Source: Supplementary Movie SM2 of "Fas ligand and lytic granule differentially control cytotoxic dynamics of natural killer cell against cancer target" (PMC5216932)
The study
The authors co-culture primary human natural killer (NK) cells with adherent human cancer cells and use live single-cell fluorescence imaging to study how NK cells interact with and attack their targets.

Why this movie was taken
To follow NK cell granules and protease activity in a target together. Targets are U-2 OS (bone cancer) cells stably expressing a granzyme-B FRET reporter, CFP and YFP joined by a granzyme-B-cleavable peptide. The overlay shows YFP in green and CFP in blue; cleavage lowers YFP and raises CFP. Red is Lysobrite, an acidic-organelle dye marking lytic granules in NK cells; NK cell bodies are otherwise unlabelled. Probably no inhibitor was added. Single panel, 20X objective; the printed clock, probably hour:minute, runs from 00:00 to 00:43, about 2 min per frame. No scale bar.

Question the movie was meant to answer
How do the red granules behave when NK cells meet target cells, and does the target's reporter colour change, and when?

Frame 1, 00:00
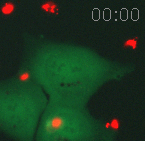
Natural killer cells are meeting U-2 OS cancer cells here, but no target shows granzyme B activity yet. An NK cell kills by forming a synapse with its target. In other work, its lytic granules gather at the microtubule-organising centre, move to the contact and release perforin, which lets granzyme B reach the target's cytosol. Cleavage of the reporter would separate CFP from YFP, ending energy transfer, so YFP emission would fall and CFP would rise. The experiment can therefore relate granule position in the killer to protease activity in the victim.

The targets, probably three, are spread, flat and closely apposed, and their YFP-dominated signal throughout the cell bodies indicates largely intact reporter. The reporter fills nucleus as well as cytosol: darker patches in the upper cell's centre are probably nucleoli, and the row of small reporter-free spots just beside that nucleus is probably vesicles.

Lysobrite marks six granule clusters, each presumably one NK cell. One cluster lies over the lower target, one at the edge where the upper target meets its left neighbour, and one by the lower target's margin; the others lie off the cells. Most clusters are compact, while one is split into separate granules. Compactness alone does not show activation, and because NK cell bodies are unlabelled, overlap cannot prove a synapse.

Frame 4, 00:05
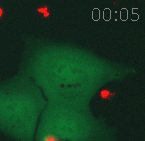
The NK cells are patrolling rather than killing: they touch targets, leave, and deliver no detectable granzyme B. The cell at the junction of the upper and left targets departs within about a minute and is gone by 00:05. Another crosses the upper target's tapering arm and reaches the gap beside the targets, travelling about half that target's width in five minutes. The cell over the lower target also slides on. Fast movement argues against stable synapses, since in other work engagement of activating receptors usually slows NK cells before granule release.

The granule clusters change shape as the cells move; the scattered set gathers within a minute, then becomes irregular, without touching a target. Granules are probably following the microtubule-organising centre and cell deformation, so gathering alone is not a sign of attack.

All targets keep YFP-dominated signal and their spread shape, so these brief encounters probably ended before effective degranulation, though delivery below the reporter's detection limit remains possible.

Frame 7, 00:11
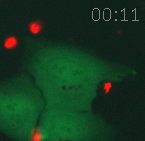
The NK cells are still searching, but one is now lingering beside a target. The cell in the concave gap next to the upper target crossed the target's arm quickly before; it now shifts only slightly until 00:09, then moves up toward the underside of the arm. Its granules stay mostly clustered but change outline. The target's margin beside it becomes stepped, perhaps where the unlabelled NK body presses on it or where the target's own edge is moving. Slowing is what early synapse formation would look like, but a cell turning round in the gap would look similar.

Two other NK cells approach the upper target's far margin, mainly after 00:07, and their granules are compact by 00:11, before any clear overlap with the target. The cell over the lower target slides to its border with the left target, its granules stretching along the cleft, probably as it squeezes between them.

All three targets remain YFP-dominated, so granzyme B activity is still undetected.

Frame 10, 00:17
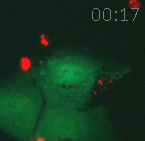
The NK cell lingering in the gap has probably attacked the upper target, which supports reading its earlier slowing as synapse formation. Its clustered granules separate by 00:13 and line the target's margin by 00:15, and its summed Lysobrite falls by more than half between 00:11 and 00:17. Release would explain this, since exocytosis neutralises granules and Lysobrite is lost; flattening of the NK cell could contribute, but the remaining granules stay sharp, so leaving focus is less likely.

Granzyme B activity appears almost at once and before the target changes shape. The CFP/YFP ratio rises barely at 00:13, clearly by 00:15, and stands about 45% above its starting value at 00:17, in cytosol and nuclear region alike, while both neighbours stay flat. Only between 00:15 and 00:17 does the target pull in its far edge, leave small bleb-like or retraction fragments, and brighten over its nucleus as it probably thickens. Fine Lysobrite specks over it, growing brighter from about 00:13, may be its own acidic organelles or vesicles taking up released material.

Two other NK cells reach the target's thin far margin by 00:13 to 00:15, just where it then retracts, so they could contribute. Their granules stay in large clusters, without comparable dispersal or Lysobrite loss.

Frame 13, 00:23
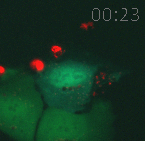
Granzyme B is now active throughout the upper target. Its CFP/YFP ratio climbs steadily from 00:17 to 00:23, reaching about twice its starting value in both the cytosol and the nuclear region, with the nuclear region only slightly behind. Neighbouring targets stay YFP-dominated, so bleaching or general drift is unlikely, though acid quenching of YFP could mimic part of this. A steady rise fits protease molecules cutting reporter after a brief delivery, but continuing delivery is also possible.

The target keeps contracting: its borders with both neighbours open into gaps and its arm thins. It retains reporter, so its membrane has not grossly ruptured.

The attacking NK cell stays in the gap and loses further Lysobrite until 00:19, when about a quarter of its 00:09 level remains; then it holds steady. This suggests a burst of large but incomplete release that has ended. NK cells usually release only 5 to 10% of their granules per kill [PMC9088006], so some of the loss may be dye leakage or a change in granule acidity.

The two NK cells at the far margin keep massed granules; one stays pressed to the edge, while the other, left behind as it retracted, scatters its granules, regathers them and touches again by 00:21. Both were there around the time the shift began, so timing alone does not exclude them, but neither loses Lysobrite as the attacker does. Another NK cell approaches with blurred granules, probably above the focal plane.

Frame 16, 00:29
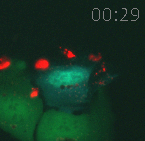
Granzyme B keeps cutting reporter throughout the upper target at a steady pace, long after the attacker's Lysobrite stopped falling. Across the whole cell summed YFP falls while summed CFP rises from 00:23 to 00:29, which thickening alone could not produce, and the CFP/YFP ratio nears three times its starting value. The nuclear region, recognised by its nucleolus-like dark patches, follows the cytosol within about two minutes. Freed fluorescent protein crosses into the nucleus in about a minute [PMC6092488], so this close tracking cannot tell whether granzyme B itself enters, and cytosol lying over the nucleus would also blend the two.

The target keeps shrinking. Its lower edge pulls off the neighbour, leaving thin strands, and the gap on its left widens, probably as adhesions fail. It still holds reporter, so gross lysis is not visible.

The attacker's remaining granules form a loose ring by 00:27, then split into two groups, so it has neither emptied nor regrouped them. Other NK cells converge with granules mostly massed, among them the blurred one, now close to the target's arm. One appears over the left target at 00:27 and reaches its border with the dying cell by 00:29. The left target stays YFP-dominated, so contact again is not yet a detectable hit.

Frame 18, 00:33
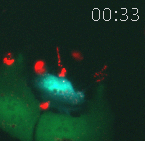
The upper target is collapsing, probably as granzyme B and the caspases it can activate dismantle its adhesions and cytoskeleton. By 00:31 its arm has pulled back into a small lobe, and by 00:33 the flat body has drawn into a narrow mound, faster than before. The nuclear region shortens and brightens, perhaps through nuclear condensation. The reporter's hue moves further toward CFP, consistent with continuing cleavage, but much of the added brightness comes from the same reporter packed into a thicker cell, since the cell's summed YFP hardly changes. Its retention still argues against gross lysis.

The first attacker does not follow: its scattered granules stay by the lower target's tip as the victim withdraws, so sustained contact with that cell is apparently unnecessary, although other NK cells still touch the victim. One of these reaches the far margin by 00:33 with its main granule mass against the edge and others strung behind, probably in a stretched tail. This resembles polarisation toward a synapse, but follows the reporter shift. Another slips down the cleft to where the three targets meet; both neighbours remain YFP-dominated.

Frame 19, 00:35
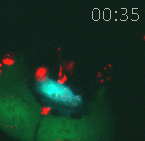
The upper target is still collapsing, but more slowly: after the abrupt rounding by 00:33, it now only tightens into a smoother spindle, mostly by drawing in its far margin. The brightest reporter lies toward one end of the nuclear region, and this bright zone is growing as the row of vesicles beside it becomes covered, so the cell is probably still thickening. Nuclear condensation may also occur but is not shown by brightness, which is now clipped at its peak. The whole cell moves slightly further toward CFP, which fits continued cleavage. A faint CFP-shifted skirt stays spread beneath the mound, so detachment is incomplete and the membrane still holds reporter.

Two NK cells keep contact as the margin withdraws. In one, the trailing granules move up and the main mass flattens along the target's edge, as expected if its tail is retracting and its granules are polarising to a synapse. The other's large, compact cluster now overlaps the margin. Neither visibly loses granules, so late attachment to a dying cell is as plausible as a second hit. The blurred NK cell has come up beside the first of them.

The first attacker's granules loosen further beside the lower target's tip, which remains YFP-dominated, as does the left target.

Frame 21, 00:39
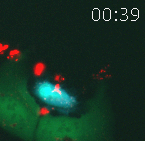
The dying target keeps tightening slowly, while one NK cell presses onto it and another lets go. Little changes by 00:37. By 00:39 the brightest reporter looks like a rounded body at one end of the cell, and the CFP/YFP ratio has levelled toward about four times its starting value, so most cleavable reporter may be cut. The rounded body could be a condensing nucleus, but its sharp outline partly reflects clipped brightness and the bright area has not shrunk, so thickening or tilting would explain it as well. The faint skirt is a little smaller but still spreads beside the lower target, so detachment is incomplete, and the cell still holds its reporter.

At the far margin, one NK cell's granules open into a loop by 00:37, then lie as a branched mass over the target by 00:39, so the cell is probably climbing onto it or clasping it. The cluster just behind is probably the separate NK cell whose blurred granules approached earlier, now coming into focus as it settles. The large compact cluster separates from the margin without visible loss, weakening the case for a second hit by that cell.

The first attacker's granules stay scattered beside the lower target, which, like the left one, remains YFP-dominated.

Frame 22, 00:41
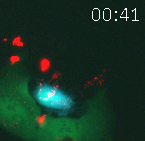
The NK cell on the dying target is spreading across it rather than leaving, and its granules are dispersing. The branched mass of 00:39 is now an irregular loop over the brightest part of the victim, with separate granules along one end and trailing off the far margin. The second NK cell just behind also looks fainter and looser. Partial degranulation could explain this, but so could flattening, defocus or overlapping cells, and the victim was already CFP-shifted.

The victim's bright rounded body has lost its outline, and its peak has moved toward the cell's middle. A condensed nucleus should not blur so quickly, so tilting or deformation under the NK cell is at least as likely. Its reporter remains inside and its ratio scarcely changes.

The large compact cluster moves farther off, intact. The first attacker's granules string out and shift slightly back toward the victim, with no recovery of Lysobrite. The cleft NK cell pushes deeper between the left and lower targets, yet both stay YFP-dominated, so there is still no detectable second hit.

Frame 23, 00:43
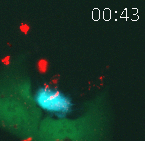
NK cells around the victim move on while the victim, now strongly CFP-shifted, stays condensed and intact. It tightens slightly and still holds its reporter, so late lysis is not seen. The NK cell on it remains attached: its loop of granules draws into a line across the bright body, with a thicker end toward the far margin and a few granules outside. The second NK cell behind it shows a ring around a central mass, and Lysobrite over the pair recovers most of its dip. This weakens my 00:41 suggestion of degranulation.

The cleft NK cell has left the junction; the granules now at the lower end of that border are probably its own, implying rapid passage. The border has closed behind it and both neighbours stay YFP-dominated. The left target's edge has also advanced toward the victim, probably by spreading into vacated space.

The large compact cluster barely moves, and two others travel away, still massed. The first attacker's granules remain scattered near the lower target, at about a quarter of their original Lysobrite. Over this movie, granule dispersal with Lysobrite loss at one contact, not massed granules or touch alone, accompanied the reporter shift; both are first seen at 00:13, so their order is unresolved.

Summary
NK cells kill by forming a synapse, releasing perforin and granzyme B from lytic granules, and letting granzyme B cut proteins inside the target. Here cleavage of the reporter shifts a target from YFP toward CFP. Until about 00:09 NK cells, seen only by their Lysobrite granules, touch and leave three spread U-2 OS cells without a detectable hit. One then lingers beside the upper target. Its granules separate by 00:13 and line the margin by 00:15, and it loses about three quarters of its Lysobrite between 00:09 and 00:19. The target's CFP/YFP ratio rises barely at 00:13 and clearly by 00:15, before the target retracts between 00:15 and 00:17. The ratio then climbs steadily, in cytosol and nuclear region nearly together, to about twice its starting value by 00:23 and about three times by 00:29. The target collapses abruptly between 00:31 and 00:33 and ends as a compact, strongly CFP-shifted body that still holds reporter, so gross lysis is not seen. Two other NK cells are at its far margin by 00:15 without comparable Lysobrite loss; more converge later, and one settles on it. The two neighbours remain YFP-dominated and spread throughout.

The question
The movie answers for one target. The reporter change starts at 00:13 to 00:15, is plain by 00:17 to 00:23 and levels off after about 00:35, when the ratio is near four times its starting value. Granules in patrolling NK cells are mostly massed; at the probable killing contact they separate, line the target's margin and lose Lysobrite at 00:13 to 00:19, as the shift begins, then stay scattered and dim to 00:43. Other NK cells scatter and regather granules without such loss, and massed granules touching the neighbours bring no shift. In another sequence from the same paper, an NK cell stays on a target for about 50 minutes with its Lysobrite kept and no shift, though its conditions are not known here. Because NK bodies are unlabelled, frames are two minutes apart and only one target is hit, the movie cannot prove a synapse, show single release events, order dispersal and delivery, or exclude help from the cells at the far margin.

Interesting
1. The probable killer drops to about a quarter of its Lysobrite in ten minutes, then neither recovers nor regroups its granules for 24 minutes. NK cells usually release only 5 to 10% of their granules per kill [PMC9088006], so it may have spent unusually much and need recovery, or lost dye or acidity without release. Sure of the drop, unsure of its meaning. Test: label NK membrane, microtubule-organising centre and a degranulation marker such as CD107a, then follow later contacts.

2. Reporter cutting continues at an undiminished pace for over ten minutes after the attacker's Lysobrite stops falling. One brief delivery may leave granzyme B active in the target for long, or caspases, which also cut after aspartate [PMC6092488], may add to later cleavage. Moderately sure of the pattern. Test: add a caspase inhibitor, or block perforin just after the first shift, and compare slopes.

3. NK cells gather at the dying target, and one settles on it, while both neighbours are spared. Dying cells or the attacker might attract or retain NK cells, or this could be chance, since two were already there as the shift began. Low confidence from one event. Test: compare NK tracks around many hit and unhit targets, with chemokine-receptor blockade.

